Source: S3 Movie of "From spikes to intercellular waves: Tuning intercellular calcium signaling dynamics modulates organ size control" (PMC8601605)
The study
The authors combine computer modelling with live imaging of Drosophila larval wing imaginal discs to ask how calcium activity in single cells relates to activity across a whole growing organ, and how hormonal stimulation and gap junctions affect it.

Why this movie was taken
It is one of a set of example recordings of calcium activity in discs, ex vivo and in vivo. This disc was dissected from a third-instar larva and cultured ex vivo. Genotype nub-Gal4>UAS-GCaMP6f: the calcium sensor GCaMP6f (grey, brighter when cytosolic calcium rises) is expressed in the wing disc pouch. The medium probably contained fly extract as a stimulus (likely 15%, inferred from the methods; the caption does not say). Single panel, spinning-disc confocal, 20x; the methods give three z-planes 10 µm apart, one time point every 10 s for one hour, which fits the 361 frames. The printed clock reads 00:00 in both first and last frames, probably because it rolls over at one hour. Scale bar 100 µm.

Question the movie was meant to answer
Does calcium signal change in the cultured disc over time, and if so where, how far and how often?

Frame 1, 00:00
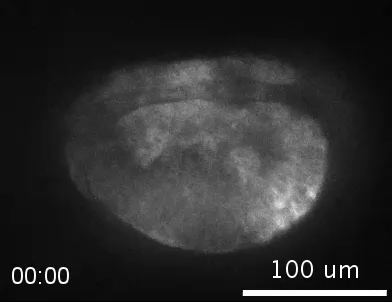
The wing disc pouch is a folded, single-layered epithelium of tall, tightly packed cells that will become the adult wing blade. Here its cells make GCaMP6f under nub-Gal4, so brightness reports mainly cytosolic calcium, though sensor level, tissue thickness and focus also contribute. In other work on this disc, ligands in fly extract are thought to act through phospholipase C to make IP3, which opens IP3 receptors on the ER; SERCA pumps then refill the store. Gap junctions, built largely from Innexin 2, let IP3 and calcium pass to neighbours, so one cell's release can remain a spike or recruit a wave. The recording asks which of these regimes the cultured organ adopts.

At the start, calcium is already uneven. A cluster of cells at the pouch margin, on the side away from the fold, holds the highest signal, with bright spots about one or a few cells wide inside a broader raised zone, so neighbours are not equally active. Much of the central pouch is dimmer, probably nearer resting calcium. The moderate patches near the centre and beyond the fold, probably distal hinge, could be calcium or tissue folding. One frame cannot show whether the bright cluster is spreading, fading or sustained.

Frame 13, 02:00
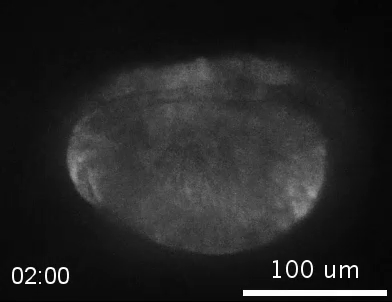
One calcium episode is winding down while another begins at the opposite end of the pouch. The central patches fade within about a minute while the tissue keeps its shape, so they were mostly raised calcium rather than folding. The original marginal cluster retreats toward the rim but stays active, and a patch beside the fold fades more slowly. Cells are probably clearing calcium through SERCA and plasma-membrane pumps as IP3 receptors inactivate; bleaching alone would not dim such local areas while others brighten.

At 01:40 a small group of cells lights up at the far margin, and 20 s later the activity spans an arc of roughly 60 µm, with brighter strands inside it. That pace and contiguity suggest release relayed between neighbours, probably by IP3 or calcium through gap junctions, although near-synchronous local firing cannot be excluded. The dim cells between the two ends show no front crossing, so this looks like a separate initiation rather than the first cluster's spread.

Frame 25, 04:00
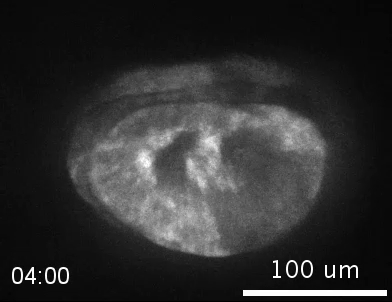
Pouch cells are now recruiting one another into tissue-scale calcium waves, well beyond the local patches seen before. From 02:20 a few cells fire at the margin away from the fold. By 03:00 several marginal foci are active, including pouch cells just inside the arc that lit at 01:40, and by 03:20 they merge into a band advancing inward at roughly 0.5 to 1 µm/s. That contiguous advance fits release relayed through gap junctions, probably by IP3 and calcium-induced release, better than chance synchrony. Central cells start independently around 03:20, and the margin near the fold on the opposite side is strongly active by 03:40, so several initiation sites feed this episode. By 04:00 activity surrounds an island of cells not yet recruited.

One flank slows to about 0.3 µm/s after 03:30 along a nearly straight edge, leaving much of one half dim. This could be a compartment-related difference in excitability or coupling, or refractoriness after the earlier cluster there; no compartment marker tests this. The arc from 01:40, now fading, appears to lie across a peripheral fold, not in the pouch margin proper. Because the pouch cells facing it fire before the band from the neighbouring margin reaches them, the arc may have helped seed this flank across the fold.

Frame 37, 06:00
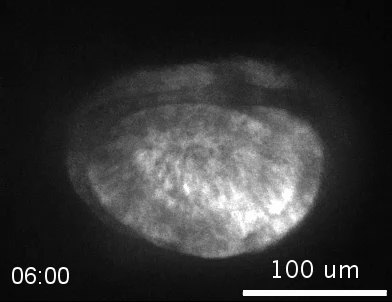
The separate calcium waves have joined and recruited nearly the whole pouch, so the organ is now in one large, shared episode. Fronts from both sides close the unrecruited island by 04:20, and the active centre then pushes into the dim half at about 1 µm/s, slowing to under half that. By 05:20 a second front from the margin near the fold and newly active cells at the opposite margin enclose the last quiet cells, which have fired by 05:40. Directed, closing fronts again favour neighbour-to-neighbour relay through gap junctions, with those marginal cells possibly firing independently.

Because cells beyond the straight edge fire within two minutes, that edge was no fixed barrier. Slow, uneven entry fits recovery from refractoriness or lower IP3, though weaker coupling remains possible.

Last-recruited cells are brightest at 06:00, while earlier ones dim but stay raised, suggesting continued release against SERCA clearance. Tissue beyond the fold changes little, so the wave appears largely confined to the pouch.

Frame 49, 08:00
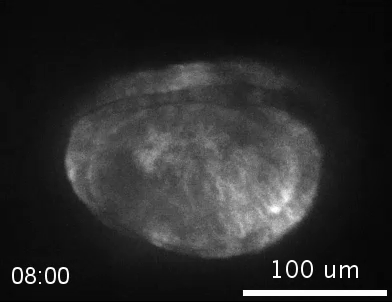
Pouch cells are now returning toward resting calcium, and they recover in sequence. The half recruited early dims first, and the trailing edge of high calcium shifts toward the last-recruited half, where a few cells near the margin stay brightest at 08:00. Fading over a minute or more, much slower than the rise, fits SERCA and plasma-membrane pumps gradually outpacing waning IP3-driven release. Persistent spots may reflect longer IP3 production or higher sensor level.

While this episode ends, a new one starts at the opposite end. Peripheral cells, probably including the band active at 01:40, brighten from 06:40 and are strongly active by 07:20. A strand reaches some 30 µm inward but fades by 08:00, as activity spreads along the rim. Just across the peripheral fold a thin arc, probably the outermost pouch cells, rebrightens by 07:50, so the fold does not fully block the signal. The recovering pouch cells further in stay dim, perhaps refractory with inactivated IP3 receptors or depleted ER, though weak coupling could also stop it.

Two patches beyond the main fold peak at different times, one near 07:00 and one at 08:00, so that tissue also signals, apparently out of step with the pouch.

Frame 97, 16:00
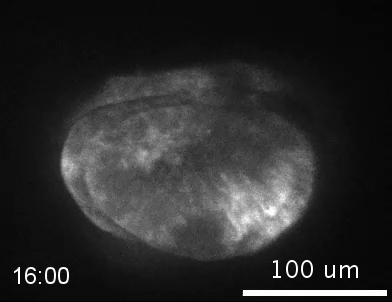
Pouch cells have recovered and fired together again, so the organ-wide wave recurs, with most cells firing about eight and a half minutes after their last activation. By 10:40 nearly the whole pouch is quiet; only the last-recruited marginal cells stay raised. This wave starts in the middle: a few central cells brighten at 11:20, and 10 s later a central group and a group at the margin away from the fold are both active, linked by a faint strand. The fold-side margin joins at 11:40. That is far faster than the later fronts, which mostly move at about 0.4 µm/s, so these groups probably reached threshold almost together rather than one seeding the others. They widen and join by 13:20 and cover the pouch by 14:40, so ER stores evidently refilled and IP3 receptors probably regained excitability within minutes.

The same late marginal region is again recruited last, and at 16:00 it remains brightest, with a fairly straight edge, as other cells decline. This fits a lasting phase lag: cells that clear calcium late are probably still refractory when the next wave arrives, although a fixed, perhaps compartment-related, difference remains possible.

The peripheral band I called a new episode at 06:40 again fires only after the pouch, so it may be a delayed follower across the fold. Tissue beyond the main fold is active at 10:40 while the pouch rests, supporting separate timing.

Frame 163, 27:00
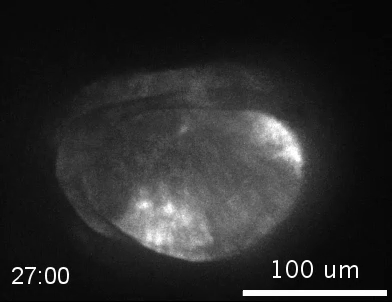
The pouch keeps cycling: cells complete another organ-wide calcium wave and are now starting the next. Between the waves a small central group fires strongly at 16:40 to 17:30, and neighbouring cells flicker until nearly 19:00, yet the activity stays within a few tens of micrometres and dies out. These are about the same cells that began the previous wave, so a local spike alone is not enough; the surrounding cells were probably still refractory.

After near-quiet at 19:00, separate marginal foci at about 19:30 grow and join to cover almost the whole pouch by 22:00. By 26:00 the margin away from the fold fires again, and by 27:00 that patch reaches about 45 µm inward. This margin restarts after only about six minutes, while the fold side takes nearly eight, so local clocks differ. Amplitude stays strong, so ER refilling and IP3 receptor recovery apparently keep pace with stimulation.

The margin away from the fold and one end of the pouch reignite in both episodes, perhaps because their cells make more IP3 or recover sooner. The large fold-side patch of 20:00 is only a small spot at 27:00, so the start is not fully stereotyped.

The late region again fires and clears last, and the new patch slows at a nearly straight flank where it did at 20:00. This strengthens a stable local difference, but inherited refractoriness still fits. The peripheral band again follows the pouch.

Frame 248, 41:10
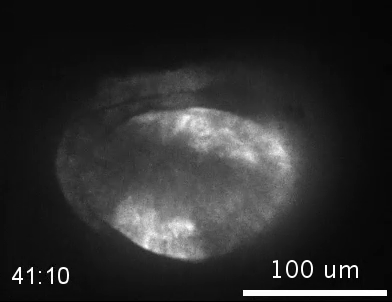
The pouch cells keep cycling without visible rundown, since 34:10 and 41:10 show much the same phase as 27:00, about seven minutes apart. The wave that was starting at 27:00 covers nearly the whole pouch by about 29:10, and the next does so again by about 36:30, so ER refilling and receptor recovery evidently still keep pace with the stimulus after 40 minutes.

In the second of these waves, a few cells at the margin away from the fold and at one end fire by 33:10, and inward spread joins other foci to cover most of the pouch by 36:10. Early margins have recovered by 37:10 and refire by 40:10, with a quiet phase of about three and a half minutes at the margin away from the fold. The late region stays active until about 39:10, close to the next start, which favours inherited refractoriness. The straight flank nevertheless recurs, so a fixed local difference remains possible. The fold-side cells now start as a long band, so initiation sites still vary.

The peripheral band and the tissue beyond the main fold brighten with or after the pouch and fade by 40:10. In the first 17 minutes the tissue beyond the fold brightened every few minutes out of step with the pouch, but from about 24:00 it peaks after each wave. It may have become entrained across the fold, although both could instead have settled to similar rhythms.

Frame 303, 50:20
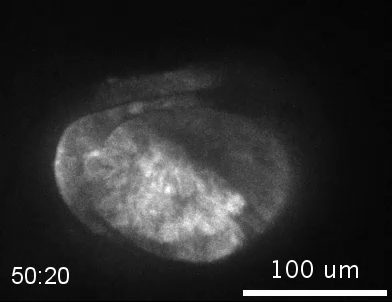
Pouch cells no longer rest together: one wave crosses the pouch as a travelling band, and the next begins before it has finished, only about six and a half minutes after the last start. About two thirds of the pouch is active at once near 43:40 and about half near 48:20, against roughly 90 percent in the preceding wave, and around 46:00 close to a fifth is still active where earlier troughs were almost silent. Stores and receptors still keep pace at 50 minutes; what has changed is the synchrony.

The late region may help seed this next cycle. Its cells are strongly active at 44:10. By 45:40 activity extends along the adjoining end margin, whose cells had fired at about 40:00 and since recovered. By 47:20 it is continuous with the fold-side band, which then moves inward and reaches the late region's edge again by 50:20. This suggests partial re-entry, with release circulating through gap junctions into cells that have just recovered. However, a separate fold-side patch at 45:40 and renewed firing at the margin away from the fold near 46:50 show that local initiation also contributes. I earlier treated the late region mainly as an endpoint, which now looks incomplete.

By 50:20 fold-side cells have dimmed while central cells remain high, so calcium travels as a band with a recovering wake. The peripheral band and the tissue beyond the fold again follow with a delay.

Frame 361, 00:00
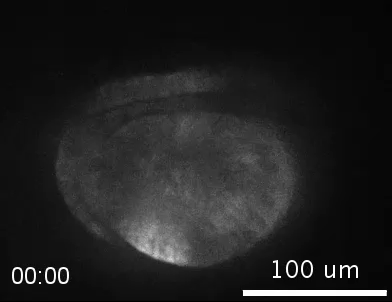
The pouch cells regain synchrony: after an incomplete end to the last wave, they fire in one nearly simultaneous organ-wide wave and begin another as the hour ends (the clock has rolled over). As the travelling band reaches the late region at 51:00 to 52:30, its cells respond with less than half of their usual rise. They had cleared calcium only three to four minutes earlier, so they were probably still refractory, which supports inherited timing over simple late wiring.

From about 52:30 a group at the margin away from the fold fires, and one beside the fold follows by 52:50. By 55:10 both have spread, leaving an oblique corridor of quieter cells that has filled by 56:00, when virtually the whole pouch is active. The late region fires strongly in this wave, by about 55:00. The fold-side cells are already recovering by 56:50, and the late region alone remains clearly active at 58:20.

From 59:00 the margin away from the fold refires, about six and a half minutes after its last start, and by 60:00 the patch has widened while the late region is near rest. This start therefore needs no re-entry; these cells more likely act as a local pacemaker, perhaps through higher IP3 or faster recovery, although brief relays could be missed. Over the hour, local starts and probable gap-junction relay made the pouch cycle roughly every six to eight and a half minutes, but no perturbation here tests that mechanism.

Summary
The wing pouch epithelium behaved as an excitable, coupled sheet. In other work, fly extract is required for such waves in cultured discs (PMC5317010), and they need the IP3 receptor, SERCA and Innexin 2 (PMC4980486). Here GCaMP6f reported patchy activity at first, then a wave from about 02:20. Groups of cells fired, bands spread inward at typically 0.4 to 0.5 µm/s and at times about 1 µm/s, and the fronts joined to cover nearly the whole pouch by 05:40. Cells recovered over minutes and refired. Eight waves passed, and a ninth was starting at 60:00. Median intervals shortened from about eight and a half minutes to roughly six and a half, with no obvious rundown. Starting sites varied, but the margin away from the fold recurred, while one region at the opposite end usually cleared last. From about 40:00 to 52:00 waves overlapped and lost synchrony, and the late region was only weakly recruited at 51:00; the next wave then filled the whole pouch. Tissue beyond the main fold was out of step early and followed the pouch from about 24:00. Relay through gap junctions is likely but was not tested.

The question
Yes, calcium changed strongly and repeatedly, and the movie answers where, how far and how often clearly for this disc. Activity began mainly in marginal groups, with some central starts, and extended across nearly the whole pouch, about 165 to 180 µm long including the peripheral band. Frames at 04:00, 05:40, 14:40, 22:00 and 56:00 show joining and coverage; 10:40 and 19:00 show near-quiet. A small spike at 16:40 that died out shows that local firing need not become a wave. In another movie of this study, a disc in Grace's low-20E medium with open gap junctions shows almost no such activity, so waves are not automatic in culture, although its medium differs. The movie does not show whether extract, IP3 or gap junctions cause the waves, nor whether they occur in vivo.

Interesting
1. The cycle quickened because cells rested for less time, not because they were active for less. Allowing for the drift and narrowing of the disc, median quiet phases fell from about 5.8 to 4 minutes, while active phases stayed near two and a half to three minutes. Faster IP3 receptor recovery, faster store refilling or rising IP3 could do this. Moderately sure; test with an IP3 sensor, an ER calcium sensor and partial SERCA inhibition.

2. Advancing waves repeatedly slowed at a nearly straight flank (04:00, 20:00, 27:00, 41:10). It could mark a compartment difference in excitability or coupling, or inherited refractoriness. The late region beyond it responded weakly at 51:00, a few minutes after a prolonged firing, and strongly once rested, which favours refractoriness at least in part. Confident it recurs, unsure why; image with a compartment marker and reduce Innexin 2 on one side.

3. Most waves recruited the pouch within about two to three minutes, but those between 40:00 and 51:00 took roughly four to five and overlapped, perhaps by re-entry from the late region. Because the last wave was again fast and complete, a progressive loss of coupling is unlikely; uneven recovery fits better. Moderate confidence; map fronts and refractoriness cell by cell, and silence the late region with local IP3 buffering.

